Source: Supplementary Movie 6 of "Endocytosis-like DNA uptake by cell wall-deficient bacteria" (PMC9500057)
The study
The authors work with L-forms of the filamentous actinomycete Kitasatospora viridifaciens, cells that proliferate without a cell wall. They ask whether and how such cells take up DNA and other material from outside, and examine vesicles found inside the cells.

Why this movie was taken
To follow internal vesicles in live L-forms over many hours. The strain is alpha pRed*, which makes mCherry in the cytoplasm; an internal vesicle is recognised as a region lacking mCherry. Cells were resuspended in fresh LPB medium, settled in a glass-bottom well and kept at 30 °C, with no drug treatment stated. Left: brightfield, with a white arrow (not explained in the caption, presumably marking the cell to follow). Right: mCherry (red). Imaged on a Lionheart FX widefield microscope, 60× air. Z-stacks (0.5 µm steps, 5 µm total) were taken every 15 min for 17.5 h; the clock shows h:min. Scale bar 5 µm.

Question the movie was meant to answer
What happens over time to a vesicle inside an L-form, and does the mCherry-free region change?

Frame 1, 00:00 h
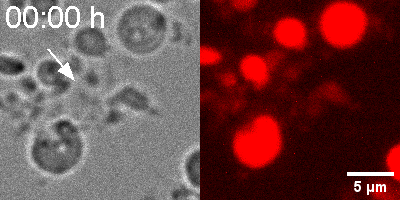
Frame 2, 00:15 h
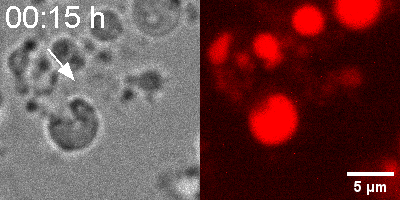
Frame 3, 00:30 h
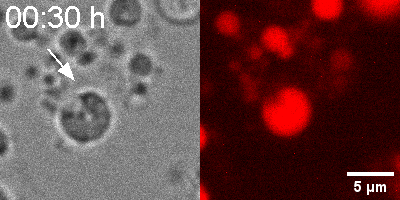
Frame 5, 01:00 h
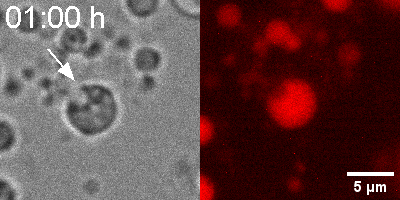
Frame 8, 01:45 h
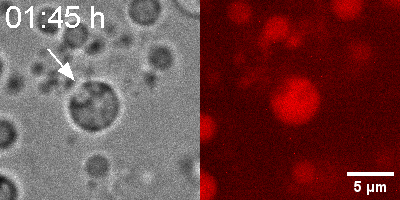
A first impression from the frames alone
An open surface cleft becomes an enclosed-looking pocket, a candidate for uptake of medium by infolding. Seen: at 00:00 to 00:15 mCherry has an edge notch and brightfield shows a pale cleft with a dark lobe curling round it. Over the next hours the outline becomes round and the pale region becomes a pocket of about 1 µm behind a nearly continuous rim, in the same sector. Inference: the membrane folds over and traps outside medium. A cell rotating, or a lobe pressing down over the cleft, could look similar, and pinching off is not captured. The change begins just after transfer to fresh medium, so a response to that transfer is possible.

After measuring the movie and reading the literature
A notch in a wall-less cell becomes enclosed
In one wall-less bacterium a notch in the cell edge narrows within 45 minutes and the edge looks continuous again after about 4.5 hours, leaving a pale pocket inside; this resembles the membrane infolding the authors already propose, but the movie cannot show whether the notch was ever open to the outside or was later sealed.

What cannot be decided comes first. To say that the notch was open, or that the pocket sealed, needs an external dye or quencher, a membrane label or the original Z-stack; none is in this file. The one control that could be run came out partly against openness: in Supplementary Movie 7, a cell whose vesicle the authors regard as internal shows missing-rim sectors of 21-78°, as wide as here.

What is seen, in 1 of 1 cell, is a shape change with a corrected timetable. At 00:00 the cell is a notched sphere about 5.4 µm wide: a pale cleft enters the upper left and a dark lobe protrudes beside it. The dark rim is missing over 78°, falls to 33° in 45 min, stays near 33-45° until 04:15 and is gone as a gap from 04:30. It is therefore not complete at frame 13. A stricter contrast test agrees in outline but is not monotonic: 33-45° in frames 1-3, 6° in frame 4, 15-30° in frames 5-11, 0-21° in frames 12-18. A low-mCherry region keeps the same sector, although frames 1-4 are saturated.

The best explanation, at about 45%, is a surface cleft that narrows as two lobes round up. It rests mainly on the concave outline and the protruding lobe in the first three frames, where edge contrast falls to zero. An already closed vesicle bulging at the edge is close behind, at about 35%, and agrees with the authors' statement, made after looking at several heights, that the vesicle was present from the start. Turning also remains possible, most of all at 04:30-05:00, when the internal pattern shifts just as the rim completes.

The cause is untested. The movie came from a successive timelapse on the same sample as Movie 5, which weakens a response to fresh medium. One other body that could be tracked also rounds at 00:15-00:30, which hints at relaxation after handling.

No brightfield repeat was found in 3 movies opened. The paper already shows the process with dextran in one cell and models it. Listeria L-forms, bacterial protoplasts and protein-free vesicles are described as doing similar things. What is left is an unreported early notch in a published cell: a reason to re-open its Z-stack, not a new phenomenon.

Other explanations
(1) A vesicle already closed at 00:00, bulging at the edge, with an outer membrane invisible in brightfield, then covered by cytoplasm. For: the authors' statement; Movie 7's internal-vesicle cell gives rim gaps as wide (21-78° absolute). Against: concave outline and protruding lobe in frames 1-3. About 35%; for 02:45-04:15 the data cannot separate it from an open neck. (2) Out-of-plane turning, or a lobe settling over the notch. For: about 40 px drift in the first hour, and correlation of the cell pattern falls to 0.42 at 04:30-05:00, just when the rim completes. Against: between 00:45 and 04:15 the rest of the pattern is kept (frame-to-frame correlation 0.69-0.94). About 17%. (3) Focus, saturation or display artefact: mCherry frames 1-4 are saturated but brightfield contrast is steady in frames 1-30 (72-99). About 3%. Cause: passive rounding after handling is plausible; the one other body I could track also rounds (1 of 1; circularity 0.50, 0.58, then 0.93-0.95 in frames 3-6), identity inferred from position. A fresh-medium response is weakened because Movies 6 and 7 came from a successive timelapse on Movie 5's sample; whether medium was renewed is not stated.

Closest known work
Nearest: PMC9500057 (source, opened), same organism, vesicle formation by inward bulging shown with dextran and DivIVA-eGFP in one cell; left as new here is only an unreported early notch in another cell already published for its vesicle loss. PMC5123018 (opened): Listeria L-forms become irregular, invaginate and form vesicles thought to hold outside fluid; emergence hard to follow in time-lapse. PMC3368840 (opened): Listeria vesicles form along the membrane but enclose cytoplasm. PMC12912728 (opened): wall-less Gram-positive cells form hollow vesicles by an endocytosis-like process, and vesicle collapse or rupture leaves surface depressions (reverse direction). PMC7264237 (opened): protoplast vacuoles attributed to endocytosis of the plasma membrane. PMC10859933 (opened): protein-free giant vesicles invaginate under osmotic stress and trap outside fluid, support for a passive route.

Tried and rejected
MCherry mask solidity as a closure measure: unusable because of saturation and bleaching. First Movie 7 fits had wrong centres, redone. Absolute gap width as proof of an opening: rejected, since Movie 7's internal-vesicle cell gives up to 78°. A general rounding of the field: only one other body could be tracked, so not generalised. Rotation alone: weak for 00:45-04:15, not excluded in the first three frames or at 04:30-05:00. Prompt response to fresh medium: not supported by the text. The late disruption was not independently tested; mCherry is too dim by then.

